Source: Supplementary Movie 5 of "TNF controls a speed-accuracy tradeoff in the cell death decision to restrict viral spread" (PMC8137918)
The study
The authors infect cultured mouse cells and whole mouse corneas with fluorescent herpes simplex virus-1 (HSV-1), film infection and cell death, and test what the cytokine TNF does to both.

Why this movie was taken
It is the infected cornea without added TNF, the comparison for a TNF-treated one. A cornea from an R26-H2B-mCherry mouse (fluorescent nuclei) had a small area of its epithelium disrupted with a rotating burr, was incubated overnight with HSV-1, washed, dissected, embedded in agarose and imaged live by light-sheet microscopy. Purple: virus (tagged capsid protein VP26). Orange: dead cells (Sytox Green, a nucleic acid stain). Grey is presumably the nuclei; this is not stated. One panel, a 3D rendering in an outlined box; the view differs between the first frame (side-on) and the last (closer to face-on). The printed clock runs from 00:00 to 48:00 h; whether zero is the start of imaging or of infection is not clear. Scale bar 100 µm. The frames carry no treatment label.

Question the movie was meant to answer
Where do virus signal and dead cells appear in the cornea over 48 h, and how does each change with time?

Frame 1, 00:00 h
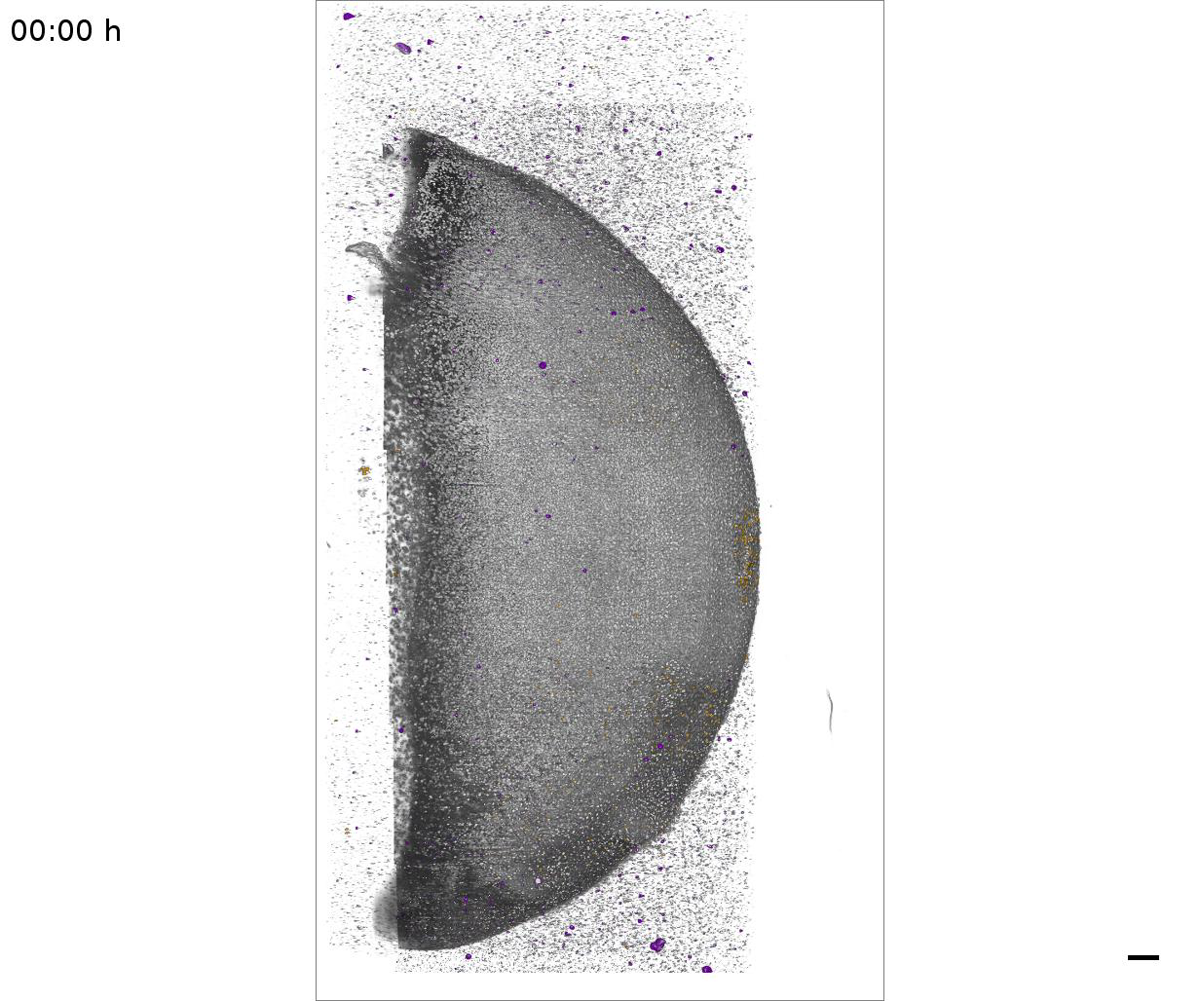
The cornea is a clear dome covered by a stratified epithelium. Surface cells sealed by tight junctions keep microbes out, basal cells and limbal stem cells replace those that are shed, and beneath lie the keratocyte-containing stroma and the endothelium. HSV-1 infects intact corneal epithelium poorly, so the burr probably gives it access to deeper, more susceptible cells. From there it can pass from cell to cell, while infected cells may die through viral damage or through their own defence, which can remove the virus's factory. This explant has lost its blood supply, so mainly resident cells can respond. VP26 is made late in infection, so strong signal in the tissue would report capsid production; Sytox enters only cells whose membranes have failed.

At the start, the epithelium looks largely continuous, with densely packed nuclei across the dome. Dead cells cluster at the apex and are sprinkled over one flank, where the nuclear covering looks uneven. These may mark the abrasion or handling damage, since no VP26 focus accompanies them. VP26-channel spots are sparse and also lie outside the tissue, so many are probably debris or background. No established infection focus is evident yet, although early infection, before capsid protein accumulates, would go unseen.

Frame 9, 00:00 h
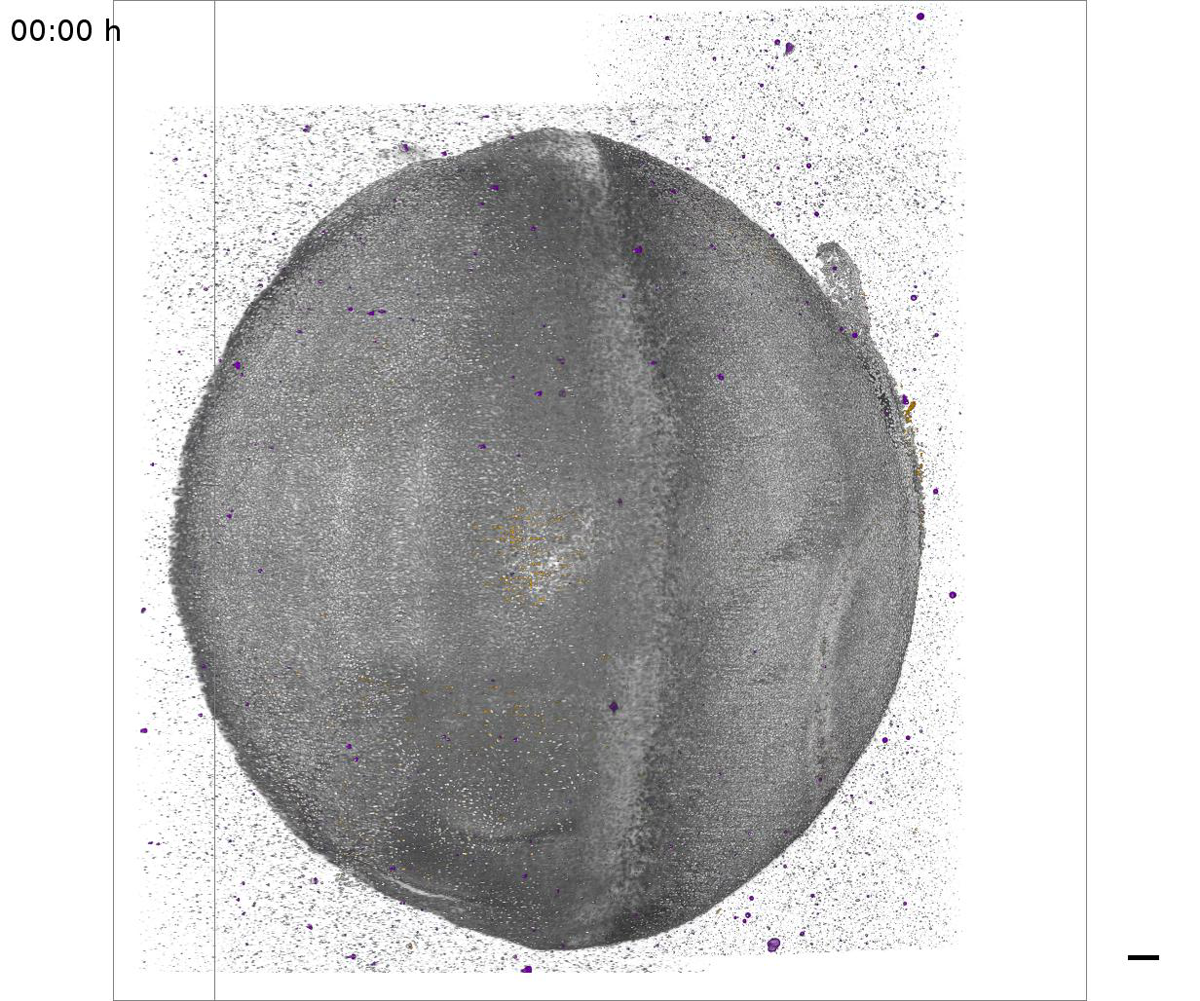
The cornea has not advanced in time: the clock still reads 00:00 h and only the viewpoint has turned, so nothing here reports spread or death. Seen more face-on, the dead cells at the apex form one compact patch, roughly 300 µm across, where the nuclear signal is patchy and brighter than in the surrounding sheet. A small, sharply localised central injury fits the burr abrasion better than general handling damage, though the site is not marked. The brighter nuclei could be condensed chromatin in injured cells or nuclei exposed where surface layers were removed. Another small group of dead cells lies at the rim, probably from dissection.

VP26 has still not built up as a focus in the apical patch, so the deaths there need not be viral; early infection remains possible. On the flank, the straight-edged shading suggests image tiling, but a curved crease crosses the epithelium there and Sytox-positive cells are sprinkled between it and the apex. The wall has therefore probably buckled or been pressed in, perhaps because the excised cornea lost its intraocular pressure, and some cells there have died.

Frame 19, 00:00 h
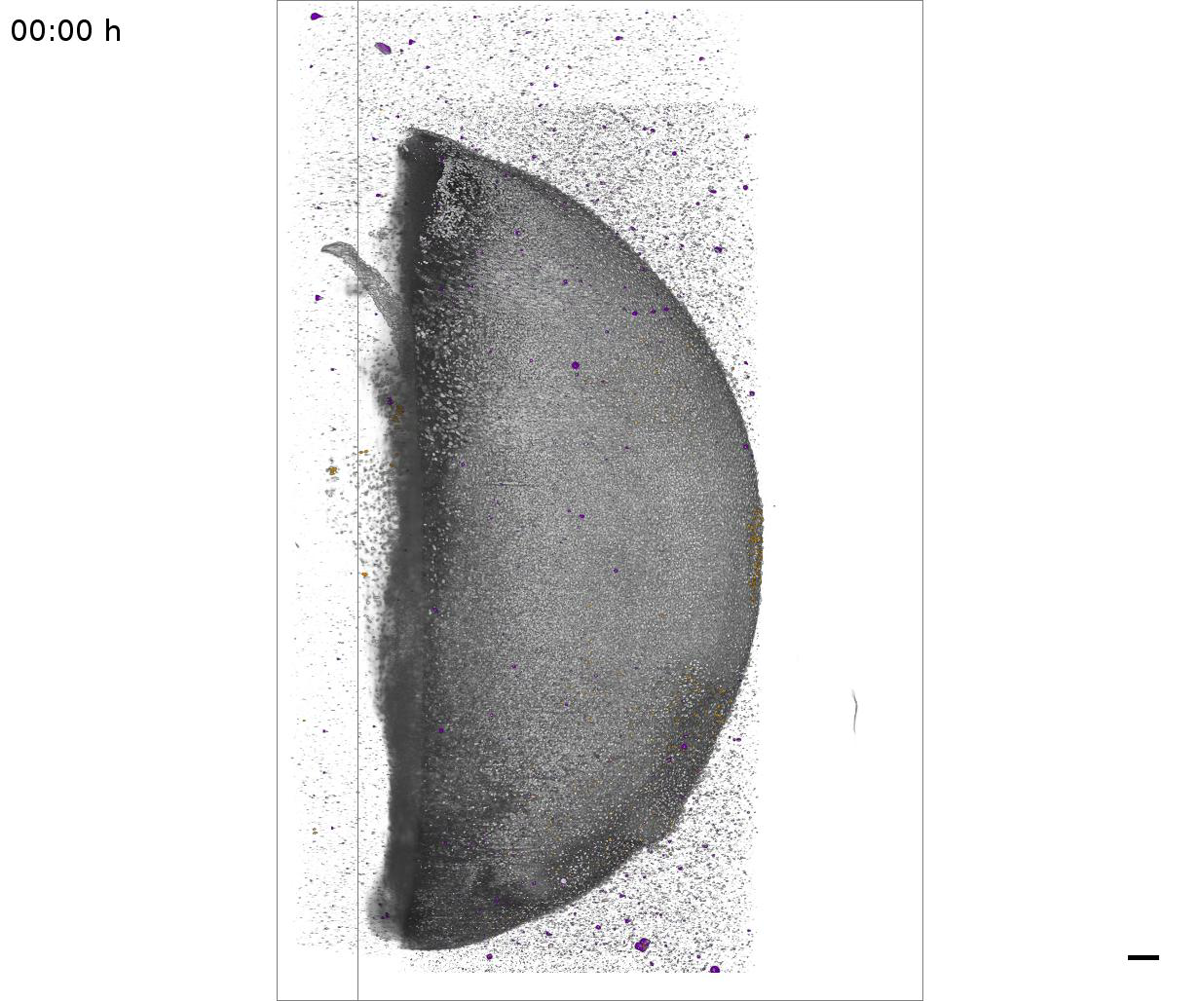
The cornea is still at 00:00 h, so this turn of the view adds depth rather than time: no viral spread or new death can be read from it. In profile, the apical dead cells form a thin band, a few tens of micrometres deep, along the outer convex surface, and from the concave side almost none of them show. Death therefore appears largely confined to the epithelium, as expected if a burr scraped the surface layers and spared the stroma and endothelium, although rendering limits how exactly depth can be judged.

At the cut rim, a strip of tissue hangs free and loose nuclei, a few of them Sytox-positive, lie just outside the edge, which supports dissection damage there. VP26 spots on the concave side are isolated and not gathered beneath the apical injury, so they are probably debris or aggregates. The cornea thus starts with superficial injury but no visible capsid-producing focus, the baseline for judging later infection.

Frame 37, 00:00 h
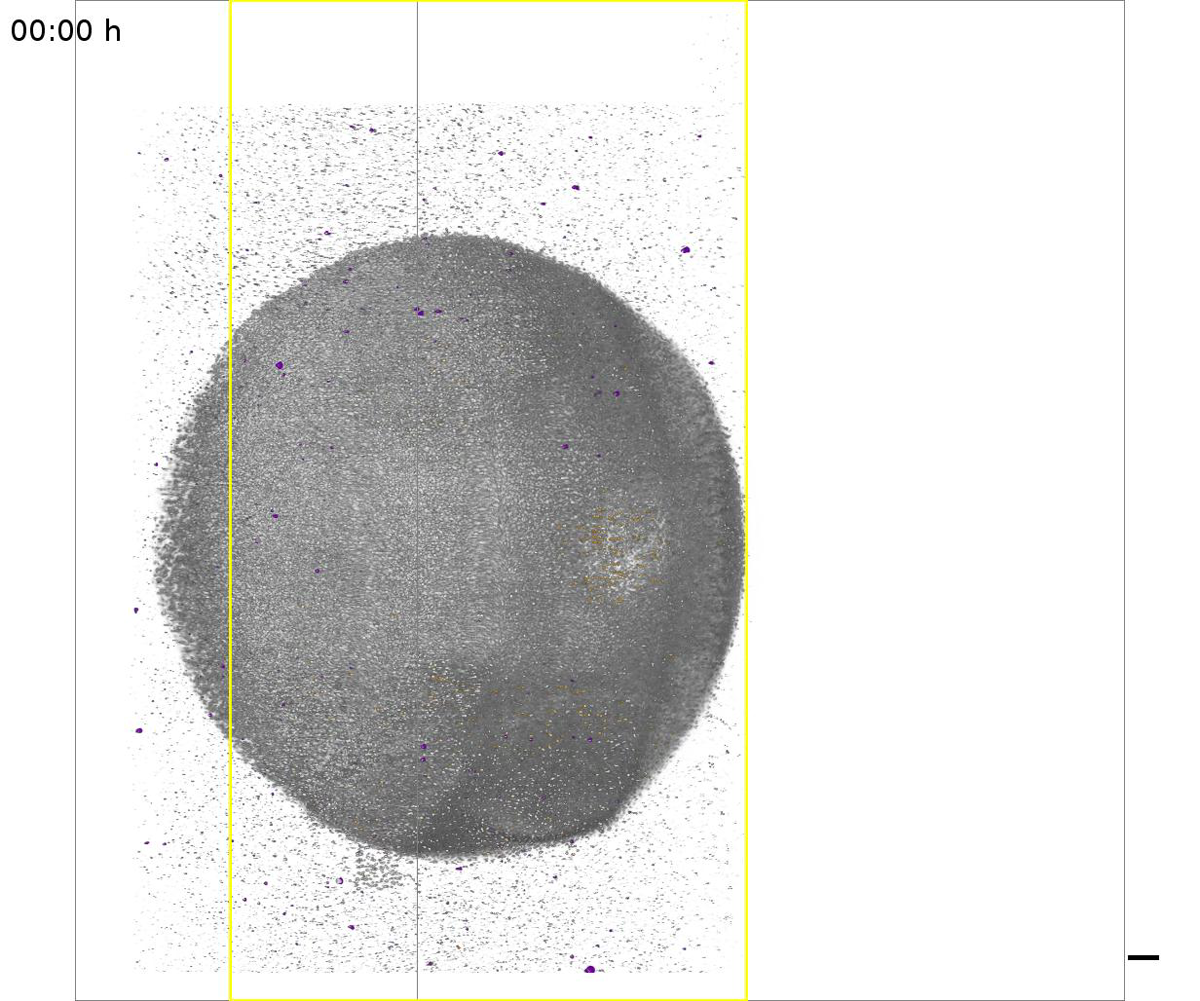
The cornea is still at 00:00 h, so neither infection nor death has progressed. Its outline shrinks mainly because a digital cut removes the rim from the rendering, leaving the central cap; no tissue has contracted or been lost. With the dissected margin gone, the apical patch of dead cells remains, and so does a sparser, broader scatter of Sytox-positive cells on the flank. The flank deaths therefore cannot be put down to the cut edge alone. The cap's contour is flattened on that same side, which together with the crease fits a dent in the wall, so bending or handling probably contributed, along with possible scraping or normal shedding of surface cells.

Within the apical patch, many of the brightest nuclei lie between Sytox-positive cells rather than clearly coinciding with them. That slightly favours membrane-intact cells exposed by the burr over nuclei of dying cells, though overlap is hard to judge in a rendering. If alive, such cells would be plausible early hosts for HSV-1, but VP26 still forms only scattered spots, with no focus in or around the injury.

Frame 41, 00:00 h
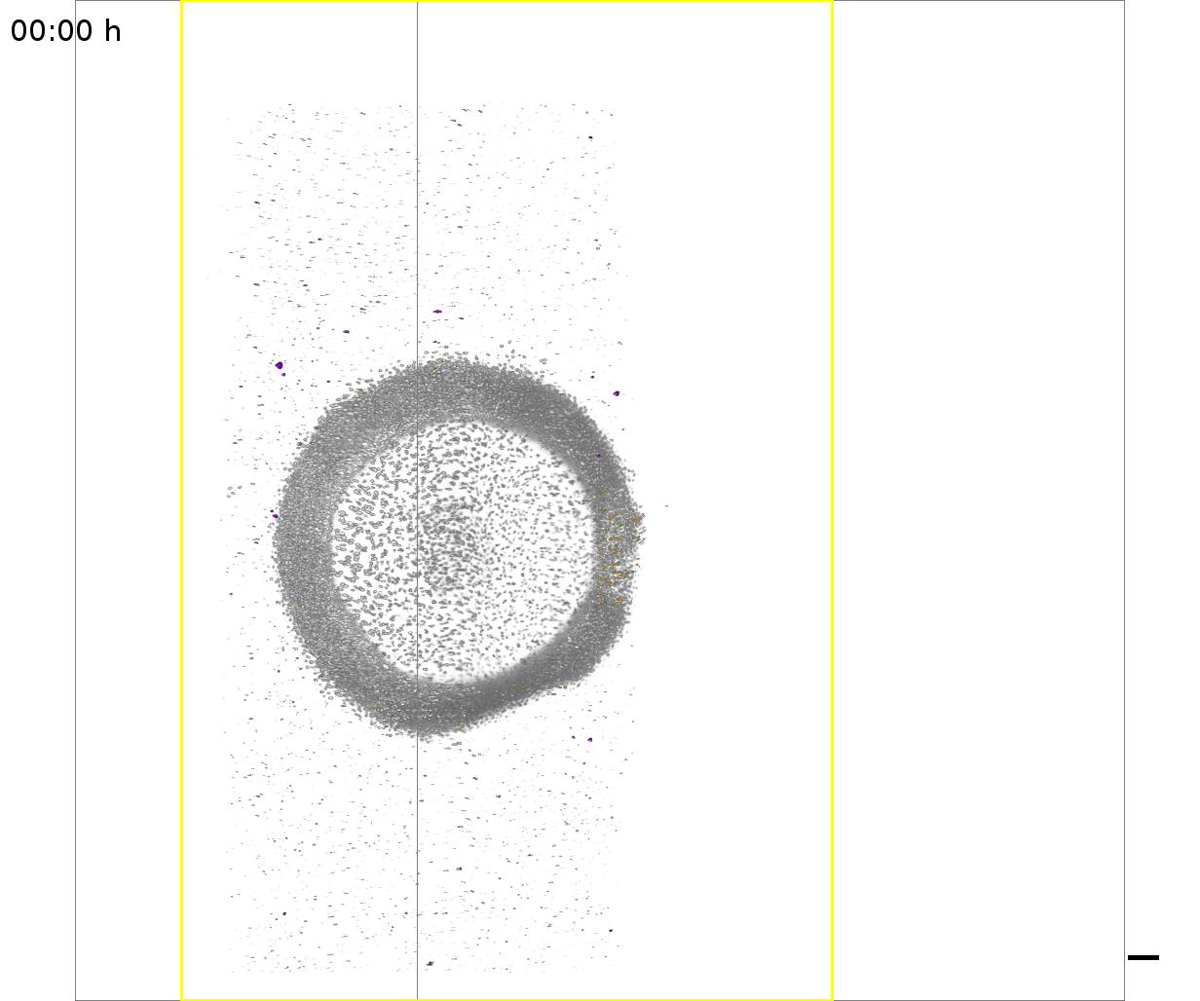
The cornea is still at 00:00 h and is being digitally sectioned, so the opening centre and shrinking outline are not a hole or contraction. The slice separates two compartments. The epithelium forms an outer ring of tightly packed nuclei, and inside it lie scattered nuclei in unlabelled space, most likely keratocytes embedded in stromal collagen. The ring looks about 150 µm wide, thick for mouse epithelium, but probably because a curved sheet is cut obliquely. On the dented flank beside the injury both borders of the ring are flattened, so the whole wall bends inward there and not just its surface cells.

At the injury, Sytox-positive cells sit within this ring and at its outer edge, while virtually none appear among the stromal nuclei. This strengthens the earlier reading that death is largely epithelial. The stroma shows no VP26 focus either, and the few remaining spots lie mostly outside the tissue or at its margin. HSV-1 therefore shows no detectable late-stage infection in this slice, although early infection would remain invisible, and signal from deep tissue can be weaker.

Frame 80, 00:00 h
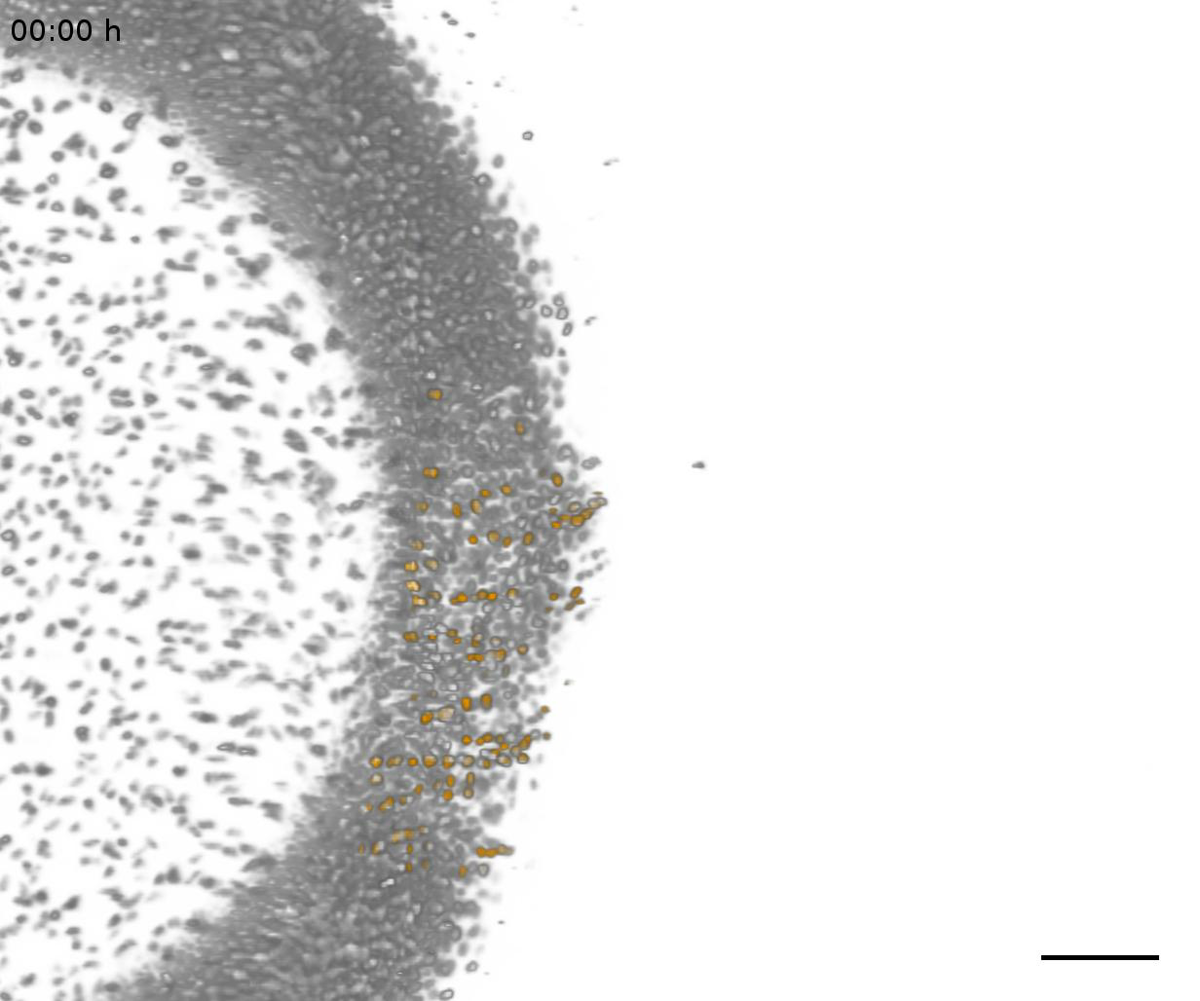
The cornea is still at 00:00 h; closer magnification now resolves the injury cell by cell. Along roughly 400 µm of epithelium, dead cells are interspersed with Sytox-negative nuclei, which are more loosely packed here than in the neighbouring epithelium, and the outer edge is ragged. The burr has probably killed or detached some cells and loosened their neighbours, weakening the barrier. The regular rows of dead cells could be burr tracks or a sampling artefact.

One correction: Sytox-positive cells reach the inner border of the epithelial ring, so damage may extend to basal layers rather than only the surface, though the oblique cut leaves this uncertain.

Keratocyte-like nuclei persist right beside the injury and are Sytox-negative. In other corneas, scraping triggers keratocyte apoptosis; no membrane failure is evident here, though early apoptosis would be missed. No VP26 focus is visible among the exposed cells.

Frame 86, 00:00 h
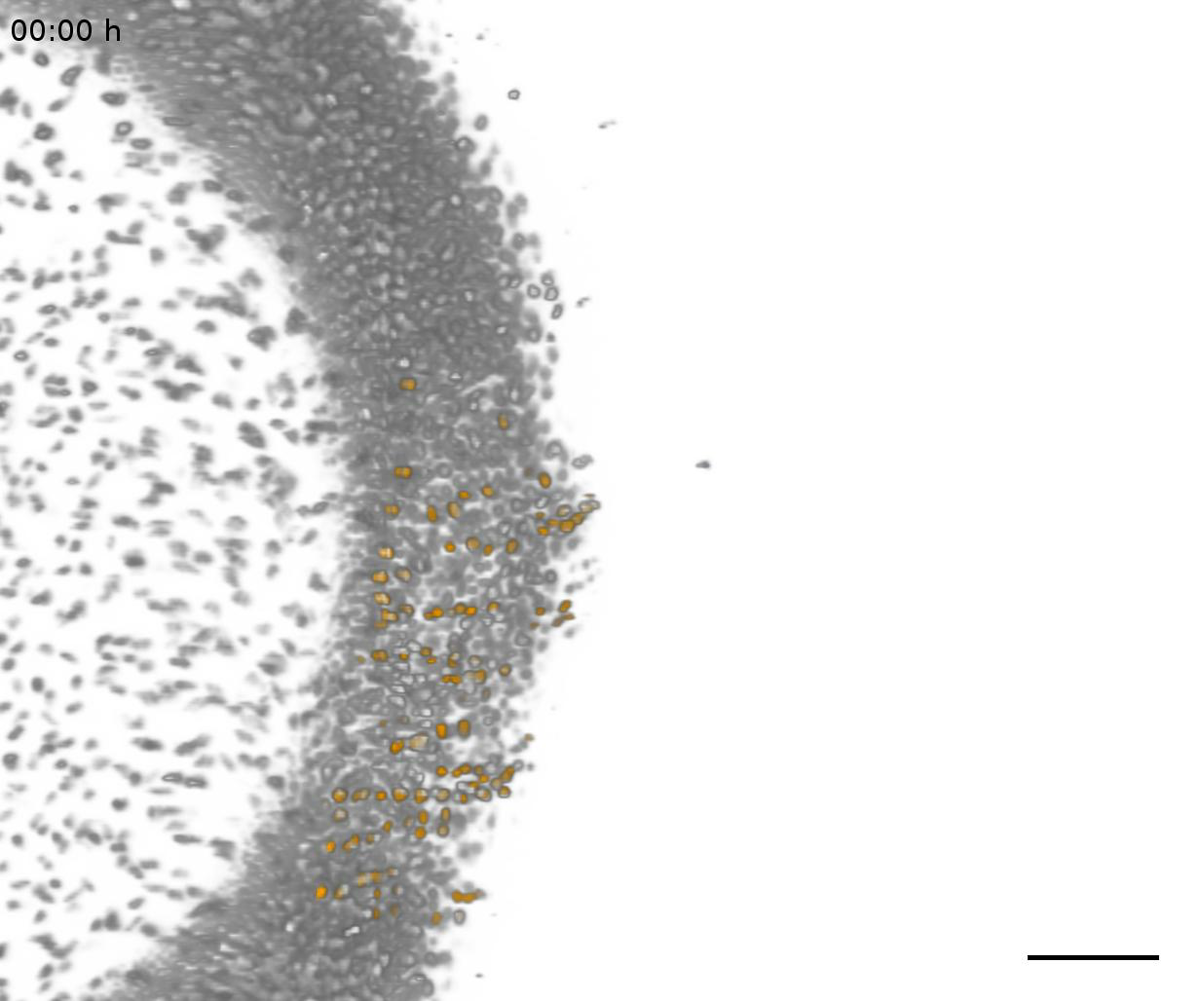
The cornea is still at 00:00 h and only the magnification has risen slightly, so neither infection nor death has advanced. The same Sytox-positive cells keep their places among the same neighbours, and no VP26 focus has appeared. One dead cell near the end of the injury looks brighter, but with no time passing that reflects the rendering, not a new death.

The closer view shows that the epithelium is not stripped bare at the injury: loosened, mostly Sytox-negative cells still span roughly the same width as the intact sheet beside them. The burr may therefore have disrupted the layers without removing them. Alternatively, because the cornea was incubated overnight, neighbouring cells may have begun to re-cover a scrape, as epithelial cells do in other corneal wounds. Either way, many apparently living cells remain beside the dead ones as potential hosts for HSV-1.

